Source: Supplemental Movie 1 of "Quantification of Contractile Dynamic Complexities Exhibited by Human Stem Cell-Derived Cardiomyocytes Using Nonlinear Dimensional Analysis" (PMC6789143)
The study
The authors film cardiomyocytes made from wild-type human induced pluripotent stem cells (hiPSC-CMs), turn their movement into waveforms by motion tracking, and analyse these with conventional amplitude and frequency measures and with nonlinear methods.

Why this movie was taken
It shows the motion-tracking step for one of two independent tissue samples, called Cluster A. The cells were purified in lactate medium; no drug or pacing is mentioned for this sample. Imaging was bright-field at 37 °C and 5% CO2, with no fluorescent marker; the methods give 100 frames per second over 20 s. Red marks are overlaid motion vectors, computed by matching small blocks of pixels from one frame to the next. Single panel; no clock or scale bar is visible in the frames supplied, and the movie's playback speed relative to real time is not stated. The paper does not say whether "Cluster A" means one mass or the whole field.

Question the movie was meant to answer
Where in the field is motion detected, in what directions, and how does it change over time?

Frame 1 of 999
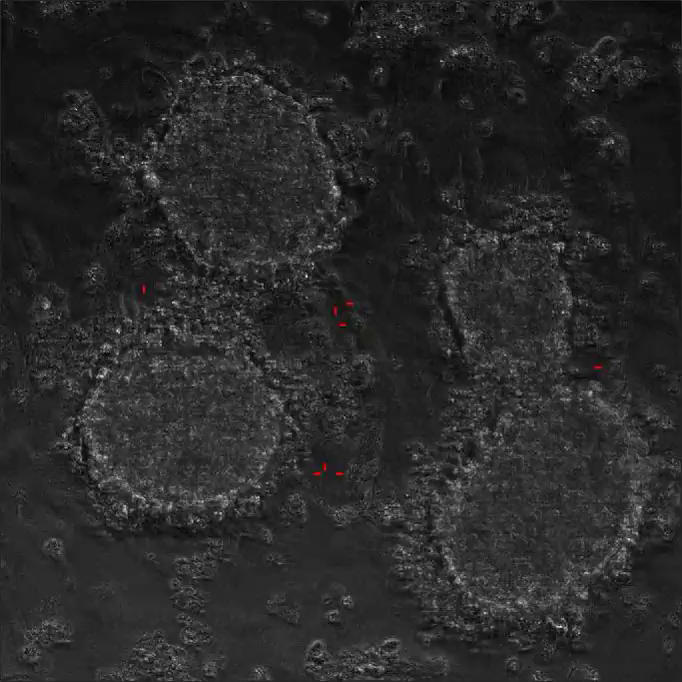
These hiPSC-derived cardiomyocytes have gathered into four dense, rounded masses, joined in two pairs by bridges of packed cells, with small clumps and single cells scattered around them. Lactate purification favours cardiomyocytes, which can burn lactate when glucose is withheld, but stromal cells could remain among the flatter cells between the masses; without a marker, cell types cannot be assigned.

In such cells generally, spontaneous depolarisation opens L-type calcium channels, the sarcoplasmic reticulum releases more calcium, and myosin pulls on actin until calcium is pumped away and the sarcomeres relax. Gap junctions pass the depolarisation to neighbours, so a connected mass can shorten as a unit. With no pacing mentioned, any rhythm should be the tissue's own. Motion tracking tests where that shortening displaces tissue, in which direction and how regularly; it reads movement, not voltage or calcium.

At this moment the tissue is mechanically quiet, probably between beats. Only eight or so short vectors appear, in sparse areas beside the masses and none within them, and they share no common direction. Block matching is least reliable in such low-texture areas, so these are probably noise rather than contraction. One frame cannot show whether each pair is electrically coupled.

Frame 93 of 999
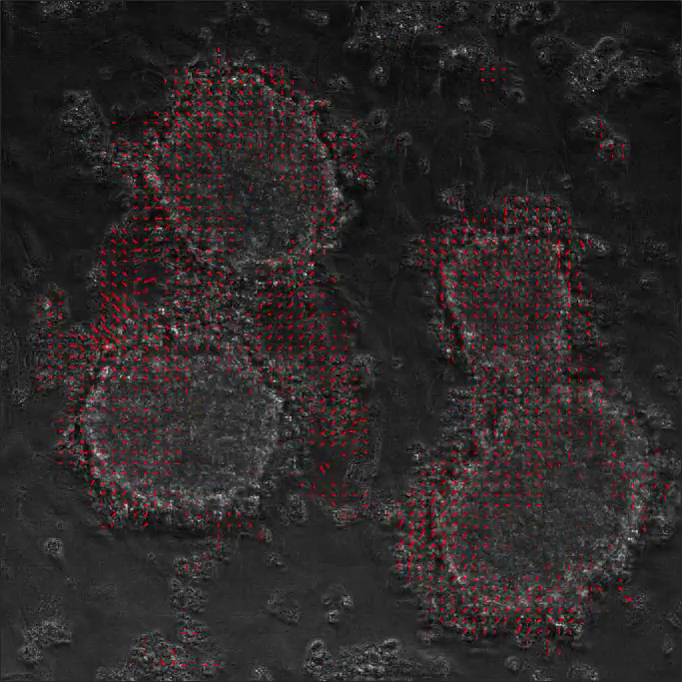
The tissue leaves its quiet phase and beats. The masses stay still through frame 79, with only isolated vectors flickering in much the same sparse spots, which supports reading those as noise. At frame 81 motion appears first along the outer flank of the upper-left mass; by frames 83–85 all four masses are moving. Such a sharp, nearly synchronous onset fits calcium-triggered shortening spreading through coupled cardiomyocytes, possibly from near that flank. In other hiPSC-cardiomyocyte sheets, though, contraction did not always begin where excitation did [PMC7511828], and that flank may simply cross the tracker's threshold sooner.

By frame 93 the rims of all four masses are being drawn inward, so this is shortening rather than relaxation. Movement is uneven. The longest vectors lie in the thinner tissue beside the left bridge, where cells may be contracting or simply being towed. The lower-left mass moves mainly on its outer side, and parts of the larger masses' interiors show little displacement; opposing pulls could balance there, so stillness need not mean inactive cells.

Most scattered clumps stay still, arguing against a whole-field shift.

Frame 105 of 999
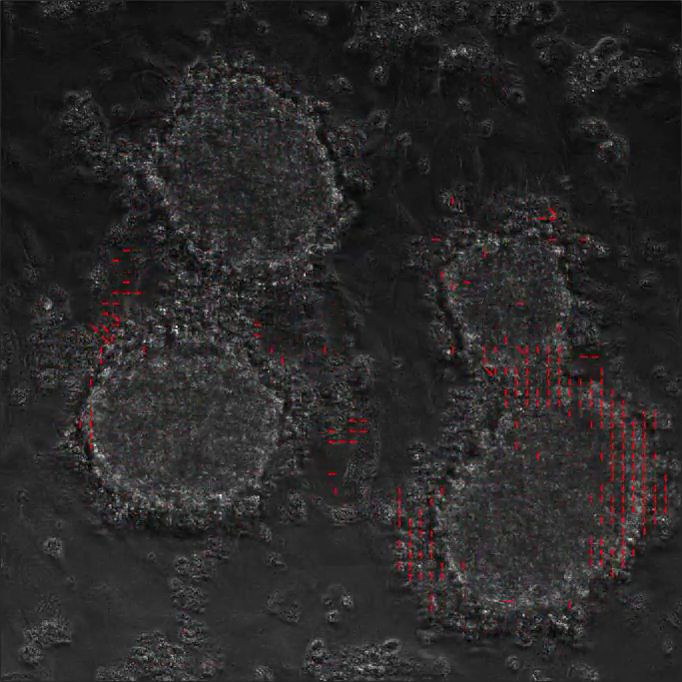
The tissue moves from fast, widespread shortening into a slower late stage carried mainly by the right pair. Vectors fade through frame 99 and return abruptly at frame 101, but the tissue itself keeps moving inward and slows steadily, so the apparent lull is probably compression and arrow rescaling rather than a pause between two movements. A fast start followed by slowing is expected as calcium-activated myosin meets rising elastic load.

In the right pair the smaller mass is drawn obliquely toward its larger partner. The bridge first shifted toward the smaller mass, then reversed, and it now follows toward the larger one. The larger mass's outer flank has reversed in the same way, while its gap-facing flank keeps sliding toward the smaller mass, so that mass twists slightly as it shortens. The smaller mass slows first; by frame 105 motion persists mainly in the bridge and flanks. Later activation of the larger mass's cells or differences in load and stiffness could explain this.

The upper-left mass is almost still, with left-pair motion confined largely to tissue beside the bridge and the lower mass's outer margin. The left pair is therefore nearing its shortened state sooner, and coupling between the pairs stays unresolved.

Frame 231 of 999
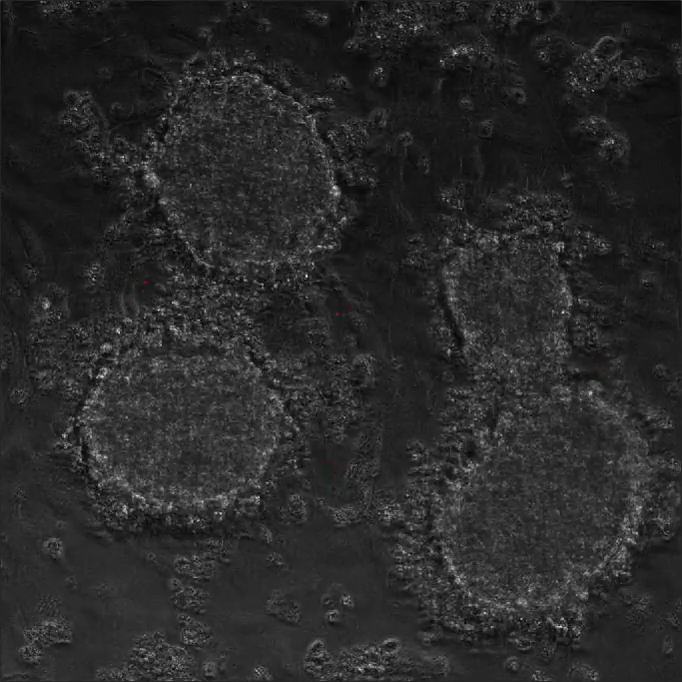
The tissue finishes shortening, holds, then re-expands region by region and returns to rest. From about frame 109 to 119 all four masses are nearly still in their drawn-in state, where myosin's pull and elastic load probably balance. Release appears at frame 121 at the far end of the larger right mass and the outer part of the smaller one, and by frame 126 the smaller mass and bridge move together away from the larger mass, along the pair's long axis. The left pair follows widely through about frame 143. By frame 147 motion has narrowed to the left pair's bridge and adjoining parts of both masses, while the larger right mass is nearly still and its smaller partner settles sideways.

The second broad movement is thus relaxation, a little slower than shortening, as expected when calcium must be pumped away and crossbridges must detach. The regional stagger could come from calcium clearance or from load.

Visible movement has essentially stopped by frame 168, and only isolated vectors appear through frame 231. The masses return to their starting positions, as expected of elastic tissue between spontaneous beats.

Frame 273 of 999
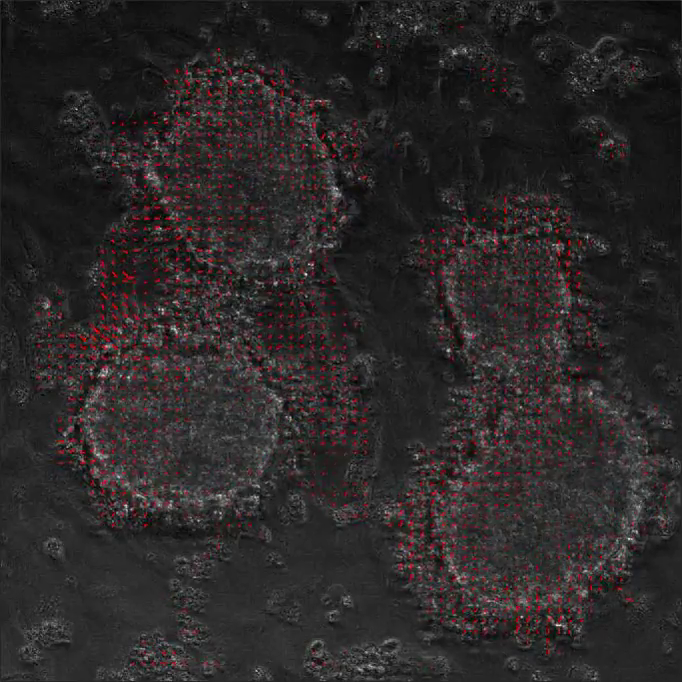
The tissue starts a second spontaneous beat after a long rest. The masses stay still through frame 261. At frame 263 movement appears along the outer flank of the upper-left mass, the site that led at frame 81, and by frame 265 all four masses are moving; by frame 273 movement extends through the thinner tissue flanking the left pair. Onset-to-onset spacing is about 182 frames, or roughly 1.8 s if every frame of a 100-per-second recording is shown, which is unconfirmed.

The tissue beside the left bridge is again drawn obliquely inward, as at frame 93, so this pattern probably reflects fixed tissue architecture and load. It moves strongly only after the masses have started, consistent with towing, delayed activation or displacement crossing the tracker's detection threshold.

The other three masses follow the leading flank within about two frames, making coincidence less likely and a shared trigger more plausible, although mechanical pulling remains possible. A few separate clumps at the upper right and bottom also move. They could be coupled through thin cells or tugged via the substrate; most others remain still, arguing against a stage shift.

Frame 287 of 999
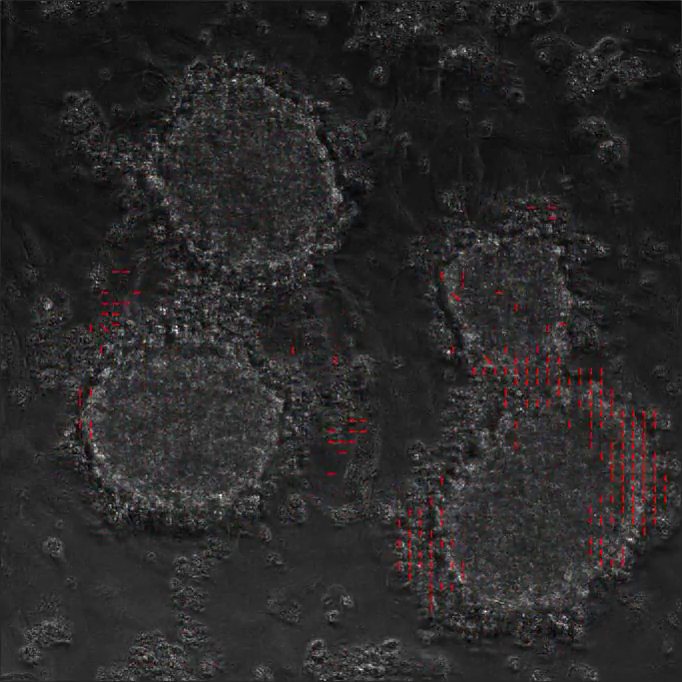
The second beat repeats the first one's shortening sequence: a fast, widespread movement that slows and narrows to the right pair. The faint marks near frame 277 and the long ones at frame 279 do not mark a lull, because the tissue keeps moving inward throughout. Such repeatability suggests a regular intrinsic pacemaker, though two beats cannot establish its variability.

The smaller right mass is again drawn obliquely toward its larger partner and largely quiets by frame 287, while the bridge and the larger mass's outer flank keep moving toward that mass's far end and its gap-facing flank slides the opposite way. The upper-left mass is nearly still, and left-pair motion shrinks to thinner tissue and the lower mass's outer edge. This recurring order favours stable differences in attachment, stiffness or activation timing over chance.

The right pair's late movement is therefore the tail of shortening. Its cells may be activated slightly later, or may be working against a more compliant load and so take longer to reach balance. The larger mass's quiet core may be moving below the tracker's threshold, and whole-step matching may force slow oblique motion into strictly vertical or horizontal vectors.

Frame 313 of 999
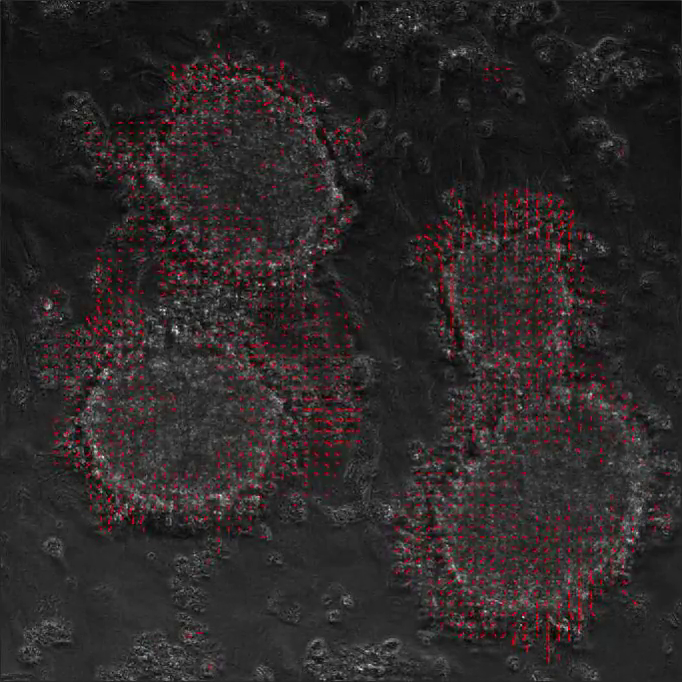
The tissue holds its shortened state briefly and then begins to relax. Motion nearly vanishes by frame 291 and stays absent through frame 301, with the masses still drawn in. It resumes by frames 303–305 in the smaller right mass, its bridge and the far end of its larger partner, the regions that led release at frames 121–126, about 182 frames earlier. The smaller mass now moves away from its partner and the far end moves outward, so the pair is re-lengthening. The plateau followed by slower return fits crossbridges detaching as calcium is cleared.

Release is staggered: the left pair moves mainly at its margins by frame 309 and over wide areas by frame 313, while the right pair continues. Different calcium clearance, action potential duration or load could cause this delay. In other hiPSC-cardiomyocyte sheets, relaxation likewise began at a site of its own rather than following the order of excitation [PMC7511828]. In the left masses, rims move more than cores, as expected if rounded tissue re-expands about a nearly fixed centre; quiet cores need not be inactive.

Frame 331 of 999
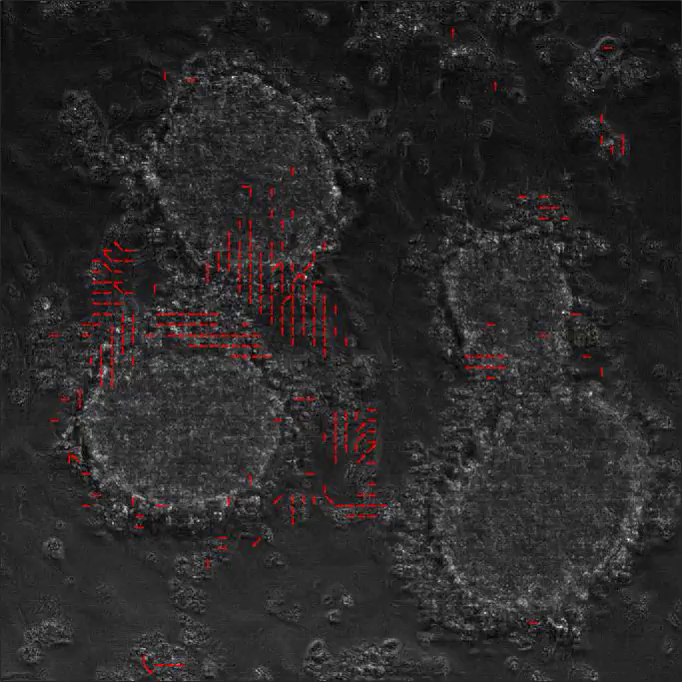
The tissue completes most of its relaxation, the left pair last. The smaller right mass slows by frame 319, while its larger partner keeps moving at its outer flank and far end through frame 325, then nearly stops by frame 328. The left pair moves broadly through frame 322, then movement narrows to the bridge, adjoining rims and thin tissue, where it persists at frame 331. This resembles frame 147, about one beat earlier, so the late release is repeatable.

Calcium pumps and sodium–calcium exchange probably have already lowered calcium in most cells, leaving slow elastic recoil where the two left masses pull on shared tissue. Locally prolonged calcium or action potentials could also explain it.

The upper-left core moves through frames 316–322, so that mass does not re-expand about its own middle: its stillest tissue lies nearer its bridge-side margin, whereas the lower-left mass does have a nearly still core. The long, axis-aligned vectors at frame 331 probably reflect minimum tracker steps and per-frame arrow scaling, so length should not be read as faster motion.

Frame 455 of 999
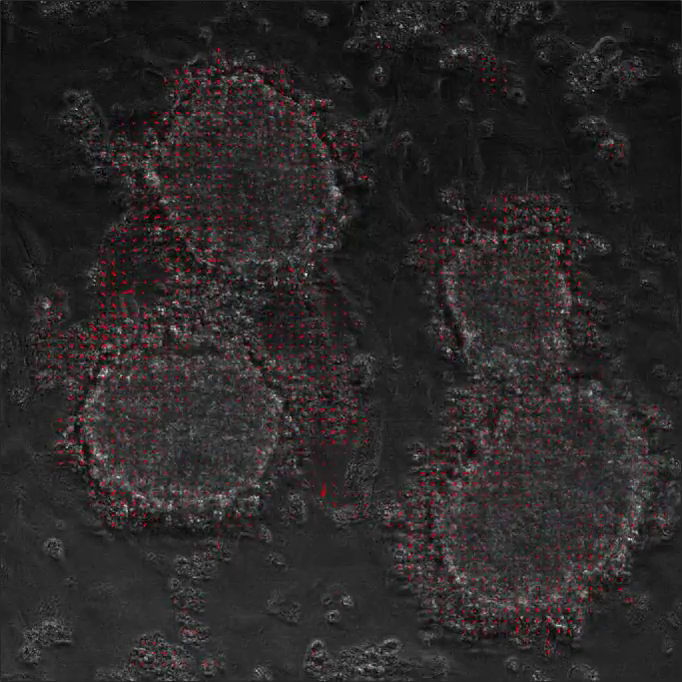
The tissue finishes relaxing, rests, and begins a third spontaneous beat. Motion has largely ended by frame 352, and the masses are still from frame 372 through 445, apart from isolated vectors at the usual noisy spots. During such rests, hiPSC-derived cardiomyocytes typically drift toward threshold, driven by the HCN "funny" current and calcium-linked sodium–calcium exchange and weakly opposed by low inward-rectifier potassium current; this movie cannot separate these.

At frame 447 marks appear around the upper-left mass alone, and by frame 449 all four masses are moving. Onset falls about 184 frames after the previous one, so three beats now fit a steady rhythm, and the upper-left mass has led each of them. A pacemaker site or early-activated region near it is plausible, though motion alone cannot locate where the voltage signal began.

By frame 455 the tissue is in its fastest shortening, with all four masses being drawn inward. The marks are faint and tiny even so, probably through arrow scaling and compression, so their size understates the movement.

Clumps at the upper right and bottom are marked again, so their movement is probably linked to the beat, by coupling or tugging.

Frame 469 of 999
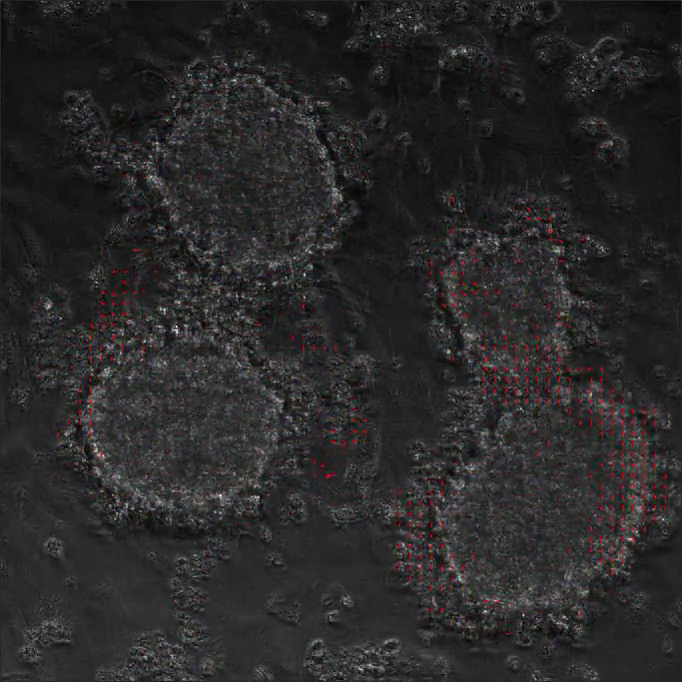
The third beat runs through its shortening phase, and the left pair finishes first. All four masses are drawn inward through frames 455–457, when the tissue moves fastest. By frame 460 the upper-left core is quieting while the thinner tissue flanking the left bridge and the whole right pair still move. By frame 464 motion is mainly in the right pair, oblique in its smaller mass and along the long axis through the bridge and flanks. It then dwindles by frame 469, perhaps exaggerated by compression.

This is one contraction, fast at first, then slowing, as expected when calcium-activated myosin meets rising elastic load. The faint marks at frame 463 and the long arrows by frame 465 probably reflect arrow rescaling rather than a pause. The bridge has by now reversed: it first shifted toward the smaller mass and is now pulled toward the larger one. The right pair's later finish could reflect later activation, longer calcium release or greater compliance.

The directional pattern matches earlier beats, spaced about 182–184 frames apart.

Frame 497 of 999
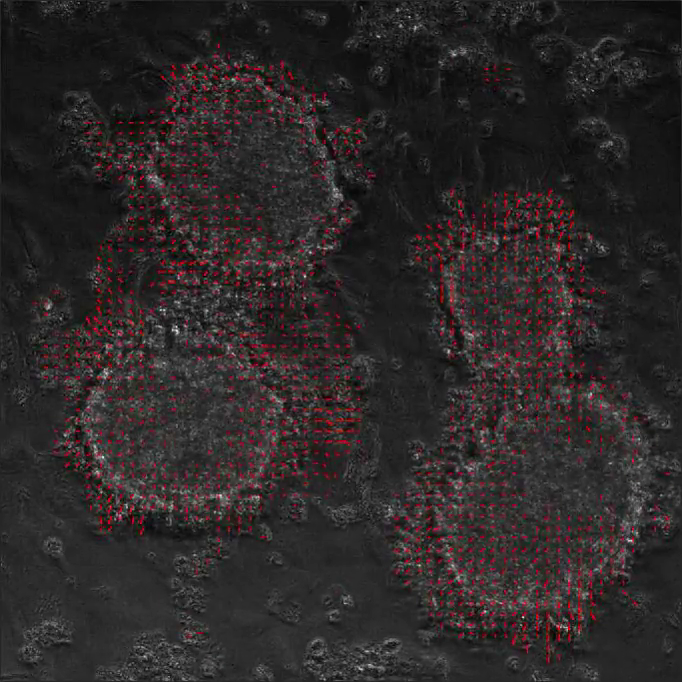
The tissue reaches peak shortening, holds it briefly, then relaxes. The larger right mass's outer flank is last to stop, creeping along the pair's axis toward the far end through frame 478, and all four masses are nearly still at frame 483. By frame 488 the smaller right mass, its bridge and the larger mass's far end move while much of the larger core stays quiet. The smaller mass moves away from its partner and the far end moves outward, so the pair re-lengthens about a balance point in the larger mass as calcium falls and crossbridges detach.

The left pair follows, at its margins by frame 492 and widely by frame 497, with its bridge centre and part of the upper core still quiet. The same order appeared at frames 304–313, about 184 frames earlier, so staggered release is a stable property of this tissue.

The right pair finishes shortening last, yet its smaller mass and bridge release first. That weakens later activation or longer calcium release there; greater compliance or faster calcium clearance fits better. The larger mass's outer flank does not share this early release, so the pair does not relax as one unit.

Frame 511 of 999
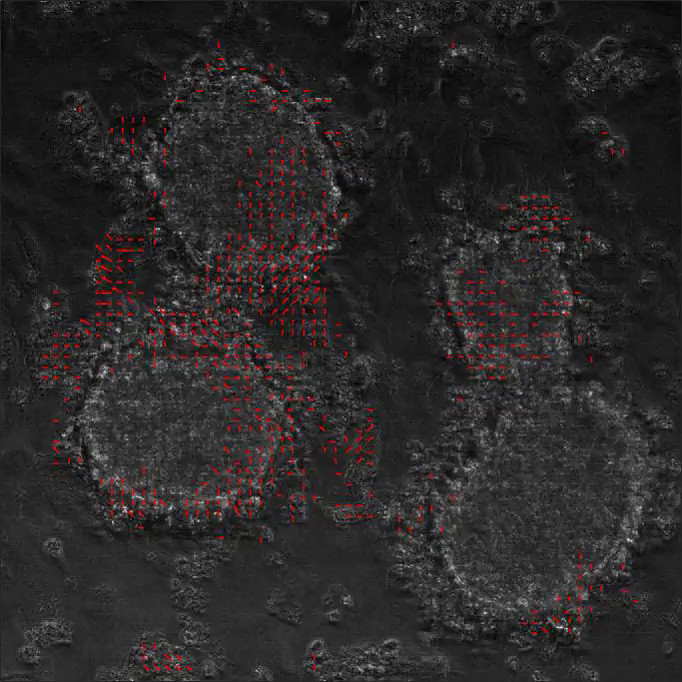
The third beat's relaxation passes from the masses to the tissue joining them. The smaller right mass nearly stops by frame 504, while its larger partner keeps moving at its flank and far end, shrinking to a few marks at frame 511. The left pair moves broadly through frame 504, including the upper core; by frames 509–511 movement concentrates in its bridge, adjoining rims and flanking tissue. During shortening the bridge centre had been drawn crosswise while hardly moving along the pair's axis, so the two masses' pulls probably balance along that axis; most of its crosswise return is over by frame 511. Late calcium removal in bridge cells is an alternative reason for the lingering movement around it.

The axis also turns: the upper-left mass re-expands mostly crosswise at frame 504, then its bridge-side part moves largely along the pair's axis. The smaller right mass, already back along its long axis, resumes sideways, as at frame 147 two beats earlier. The tissue itself follows this curved return path, so the turn is not just a tracking effect. Release there is therefore not one early event, which weakens faster calcium clearance as its sole cause; late elastic settling probably contributes.

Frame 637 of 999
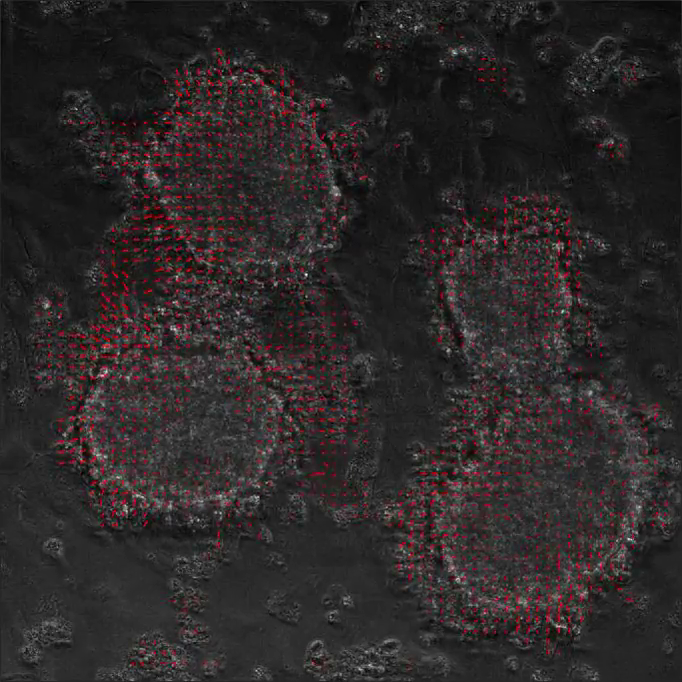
The tissue finishes relaxing, rests, and fires a fourth spontaneous beat. Movement has essentially ended by frame 532, and the masses stay still through frame 627, so these cells spend roughly half of each cycle mechanically quiet. At frame 629 the outer flank of the upper-left mass moves first, with a small clump at the upper right; by frame 633 all four masses are moving. The three onset intervals are about 182, 184 and 182 frames, a steadiness that favours a stable intrinsic pacemaker, with the upper-left flank leading every beat.

Contraction is in its early, widespread phase. The larger right mass's gap-facing flank moves largely crosswise, and its far end and both flanks are pulled toward the smaller mass, so the pair is at first shortening about a point inside that smaller mass. The right bridge has followed the same way and at frame 637 is nearly still, close to the moment its motion reverses. This could mean that cells of the smaller mass tense slightly earlier, or that they meet less resistance at first. The left pair's outer flank again moves strongly, supporting fixed architecture and load.

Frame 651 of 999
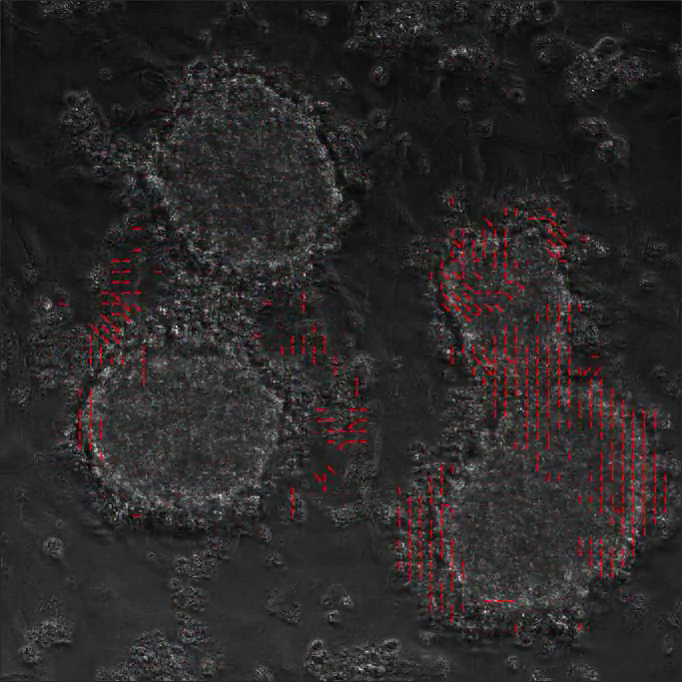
The tissue moves from its fast, widespread shortening into the slower late stage, and the left pair again finishes first. All four masses are still moving at frame 642. By frame 644 the upper-left core and much of the lower-left mass are quieting, while the right pair moves throughout. By frame 651 left-pair motion remains only in the flanking tissue and the lower mass's outer rim, as at frame 464, about 187 frames earlier.

The right bridge, at its turning point at frame 637, is now pulled strongly toward the larger mass, together with that mass's outer flank, while the far end has nearly stopped and the gap-facing flank slides the other way. The pair's balance point has thus shifted from the smaller mass into the larger one. The larger mass probably develops or sustains its pull later than its partner, although passive towing or later activation of bridge cells would look similar.

The faint marks at frame 649 just before the long ones at frame 651 probably reflect compression and arrow rescaling, not a pause followed by a second contraction.

